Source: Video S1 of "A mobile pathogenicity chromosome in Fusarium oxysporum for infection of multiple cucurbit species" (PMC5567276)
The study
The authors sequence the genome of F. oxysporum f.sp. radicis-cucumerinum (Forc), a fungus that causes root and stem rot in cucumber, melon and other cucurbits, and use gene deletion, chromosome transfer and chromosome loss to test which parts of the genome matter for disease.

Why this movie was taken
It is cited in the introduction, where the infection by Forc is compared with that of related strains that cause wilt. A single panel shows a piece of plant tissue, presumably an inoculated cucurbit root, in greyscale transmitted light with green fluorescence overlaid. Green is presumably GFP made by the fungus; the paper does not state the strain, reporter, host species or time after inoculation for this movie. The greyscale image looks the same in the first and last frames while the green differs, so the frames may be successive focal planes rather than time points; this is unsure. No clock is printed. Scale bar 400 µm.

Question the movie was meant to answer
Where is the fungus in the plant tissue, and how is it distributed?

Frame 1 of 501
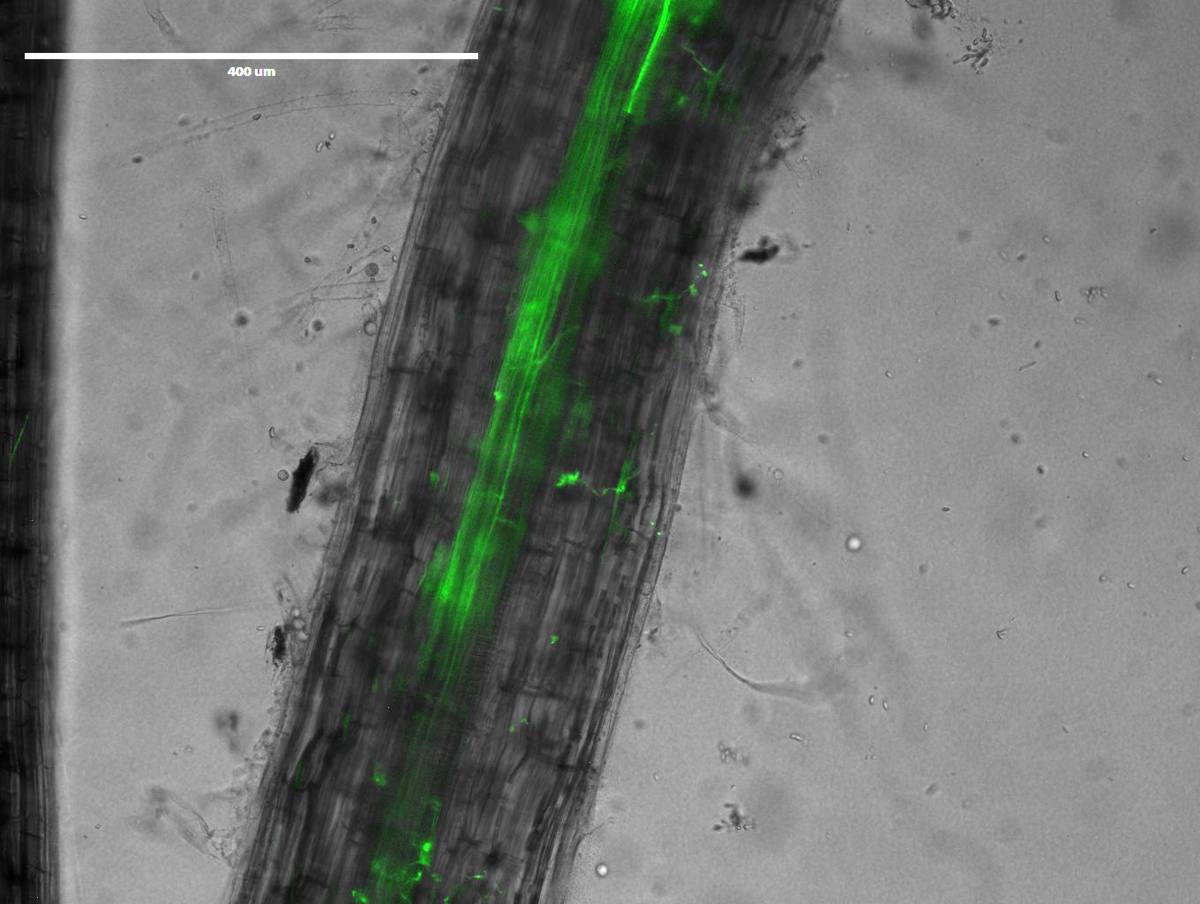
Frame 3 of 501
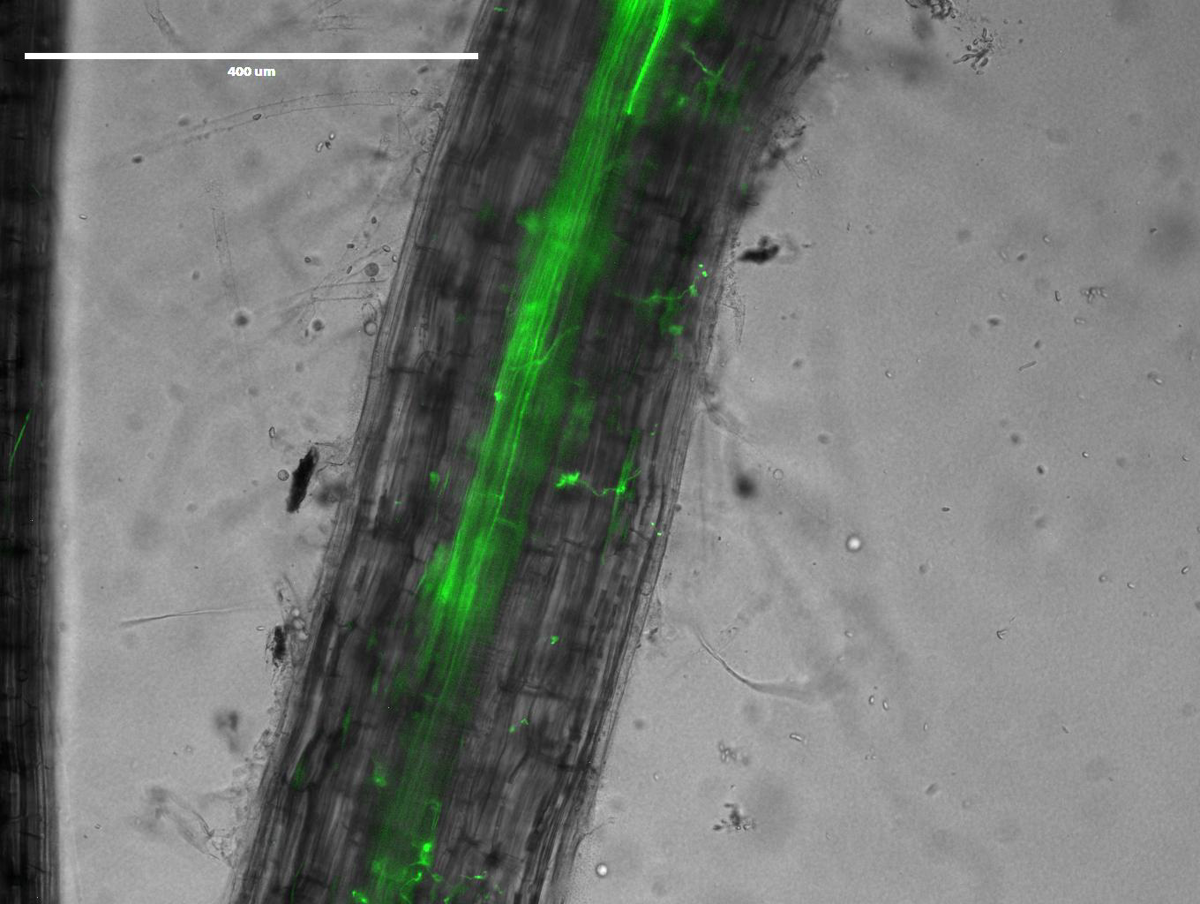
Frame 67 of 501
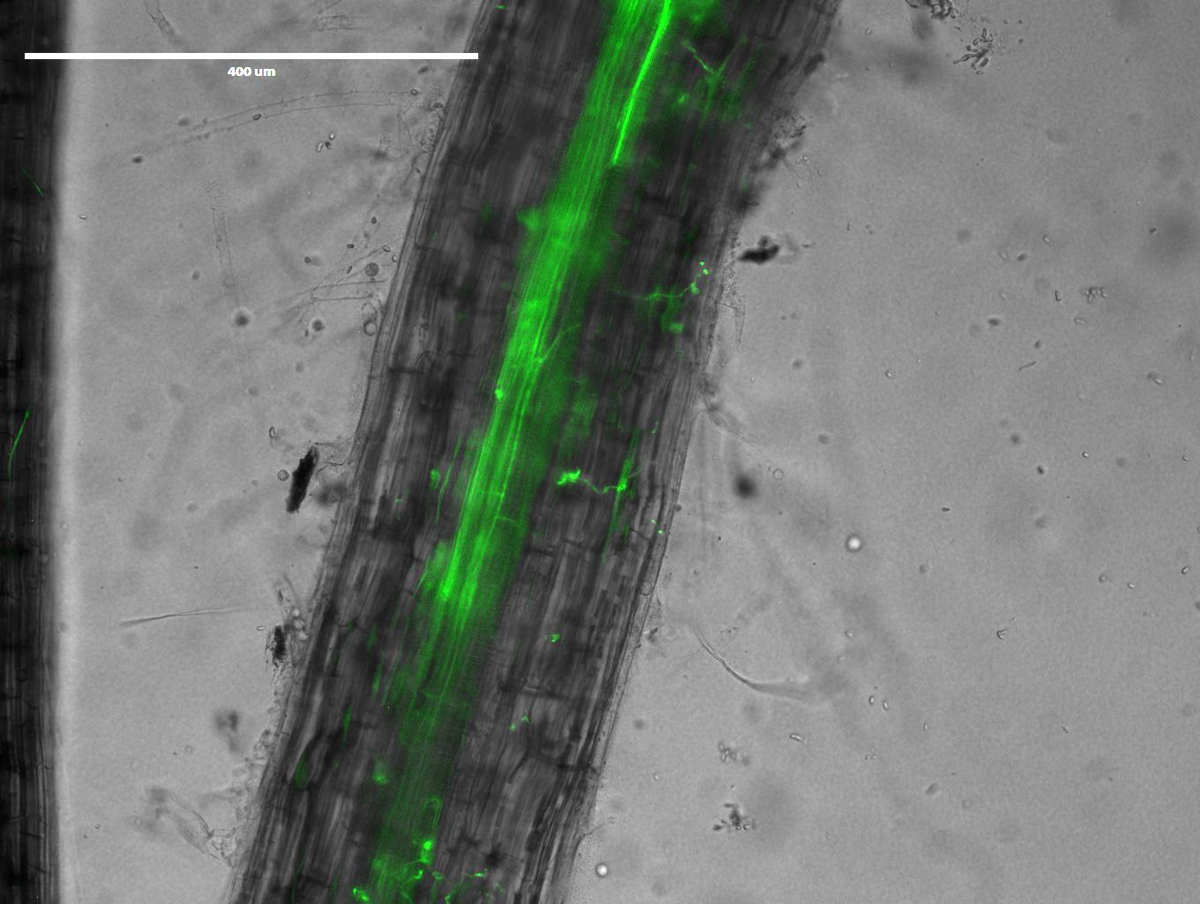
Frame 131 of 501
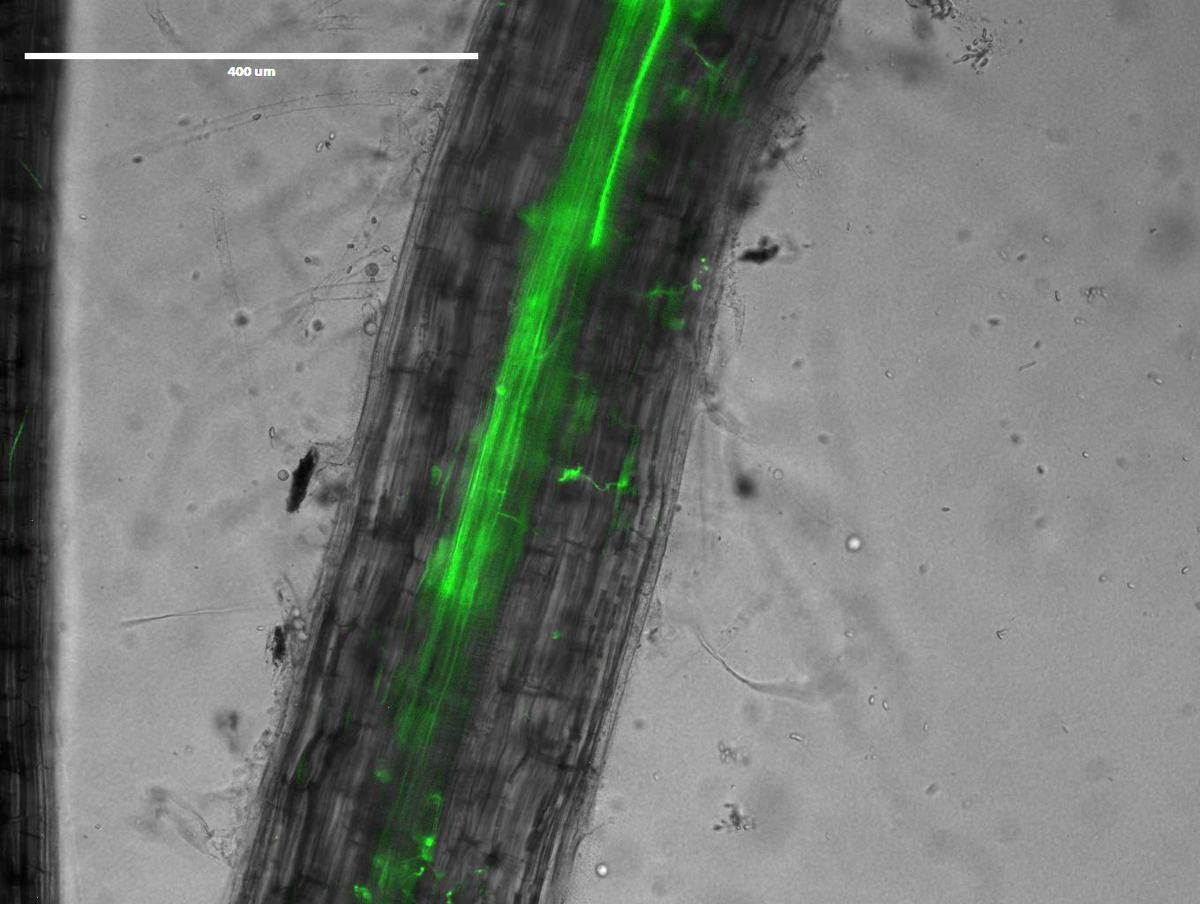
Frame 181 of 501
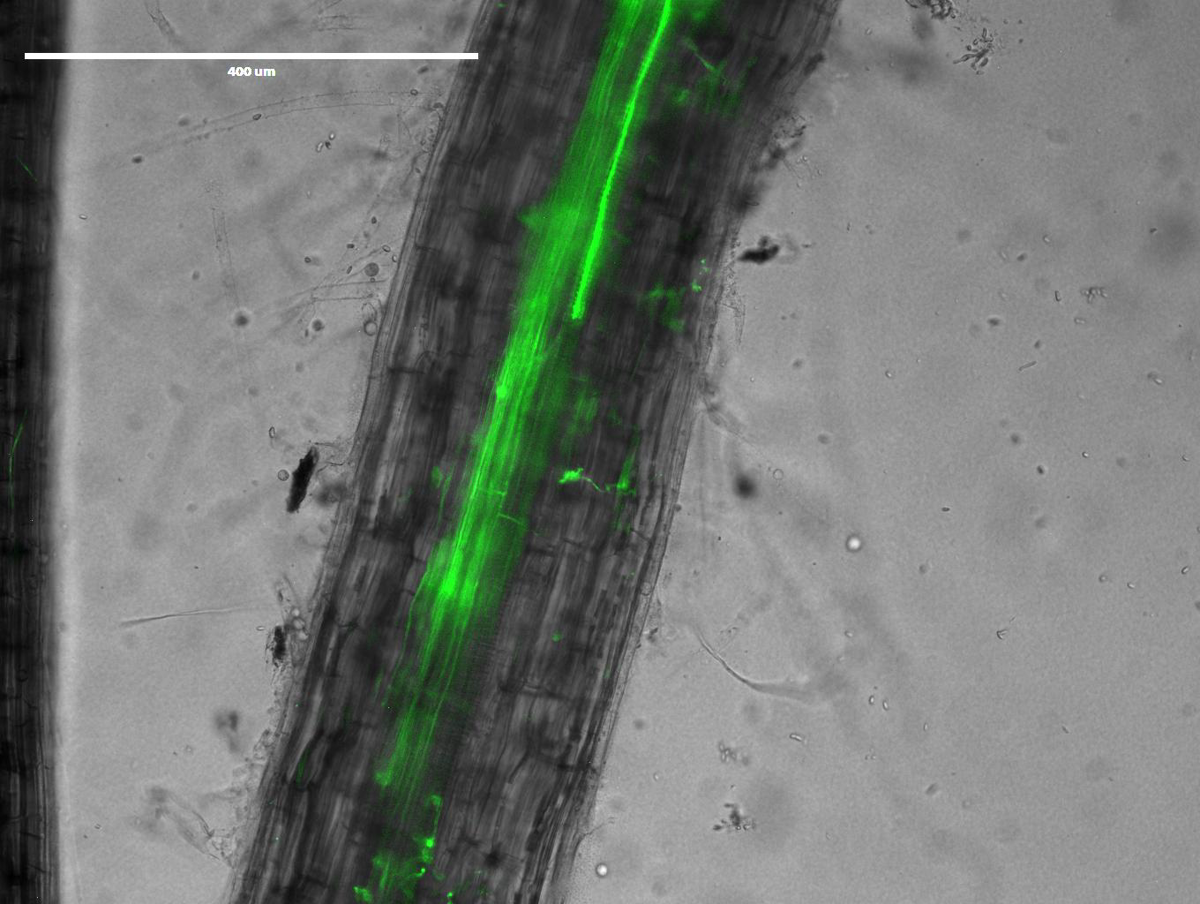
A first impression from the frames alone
Fixed bright nodes at near-regular spacing along the stele seem to divide the fungal signal into segments. Seen in frames: several stele features stay put while the fronts move. They are a side bump near the upper stele (clear in frames 1-115), the bright spot that later becomes the abrupt brightness step (frame 1, then 229-501), the lower step where the dense stele glow ends (frames 1-501), and a bright spot near the lower end of the visible root (about frames 172-286). Estimated against the scale bar on the contact sheets, neighbouring nodes are each roughly 170-180 µm apart. The first three mark edges or swellings in the signal. Established knowledge: xylem vessels are built from elements joined end to end, and root elements can be of this length. Inference: the nodes may be vessel-element joints or end walls where hyphae accumulate, cross or pause. If so, the plant's vessel architecture would set the units of colonisation. The notes treat only one step as a possible element end and do not report the spacing.

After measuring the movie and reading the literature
Bright spots along root do not segment fungus
Four bright spots along the centre of one fungus-infected cucumber plant sample do stay in place, but their even spacing depends on which of about 14 fixed spots are picked, and in 5 of 5 measured passages growing fungal fronts went past them without a clear stop.

What could not be tested comes first: no wall stain, no optical sections, and one root in one movie. What the bright nodes are made of is therefore open.

The movie is a time-lapse of GFP-tagged Fusarium in cucumber xylem, one frame a minute, with green frames over a single still grey image. The first reader saw four bright features at about 170-180 µm and proposed that vessel-element joints divide the fungus into units.

The four features are real and stay in place while in focus, with gaps of 157, 178 and 177 µm. The evenness is weak evidence. About 14 fixed positions exist along the stele, and random sets of 14 contain four this regular in 78% of trials. That figure depends on the count: about a third at 10 positions, 7% or less at six or fewer, and 0.6% had the four been named beforehand. The second node is one of the weakest peaks, so a short list by strength would not include it.

The four also differ in kind. Two of four carry a lasting brightness step, about 1.4-2.0 fold and 1.2-1.6 fold. The other two do not, and they fade when the operator apparently refocuses while the middle two persist.

Kymographs show moving fronts, including a pair that diverges from about 445 µm, between the middle nodes. In 5 of 5 measured passages by four tracks, fronts went past nodes with no clear stop: 27 and 22 minutes for 24 µm going up at the second and top nodes, 14 minutes going down at the third, and about 17 minutes or less per 8 µm for two fronts at the lowest. A 10-minute pause would have stood out at the second node, but about 30 minutes was needed at the third.

One result goes against this reading. The downward front moved at only 0.6-0.7 µm/min inside the middle segment and at 1.3-1.6 from just before its lower end onward. The separate bright column also sped up early in the recording, but not enough or at the same time to explain it all. It may also slow near the lowest node. So an influence of vessel structure on speed is not excluded.

The paper says only that the fungus grows through xylem vessels; the supplement page with the thumbnail adds nothing on nodes. A review already names vessel ends as places where conidia are trapped. I judge regular segmentation to be mostly a selection effect and the vessel-unit reading unsupported here; the two middle steps, in one root, remain unexplained.

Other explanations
(a) All four are vessel-element joints that set units of colonisation, about 7%: for, gaps near 178 µm and low chance if named in advance; against, 2 of 4 lack a lasting step, depths differ, no clear stop in 5 of 5 passages. (b) Only N2 and N3 are joints or ends of one vessel member about 178 µm long, about 20%: for, lasting steps, transverse bars near 384 and 562 µm in frames 410-499, faster downward growth beyond the segment; against, no wall visible, transverse hyphae look alike, and many other bars occur. Can be true together with the best explanation. (c) Overlap or focus: the two steps are where a bundle ends or leaves the widefield focal plane, about 40% for N2/N3. (d) Display or codec artefact, below 5%: the features drift with fixed green spots and are not saturated.

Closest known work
Nearest: PMC4632733 (passages opened), a review saying conidia trapped at pit cavities or at the end of a vessel can germinate and enter a neighbouring vessel; same idea that vessel ends matter, no live imaging, spacing or nodes. PMC10846128 (passages opened): GFP Fusarium in Luffa root xylem at fixed days, no vessel joints in the passages returned. PMC6422920: GFP Fusarium hyphae moving up carnation xylem; no match for perforation, end wall or vessel element. PMC3629054: chickpea xylem, fixed time points. PMC7853604: review of gels and tyloses. PMC11094230: only a reference-list hit. Left as new: in one root, two fixed brightness steps 178 µm apart that fronts pass; nothing of this was found in the papers opened, and the searches cover openly licensed titles and abstracts only.

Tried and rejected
End walls in the grey layer: one still, dark stele, traces of the green in the red channel; uninformative. Local-contrast map of transverse bars: too noisy for a period. Tracker speed 0.23 at N4: likely a lost track, since direct timing shows the front crossing. Drift from N2 alone misled by the passing front. First tracker had a speed prior, so fronts were retraced without it.

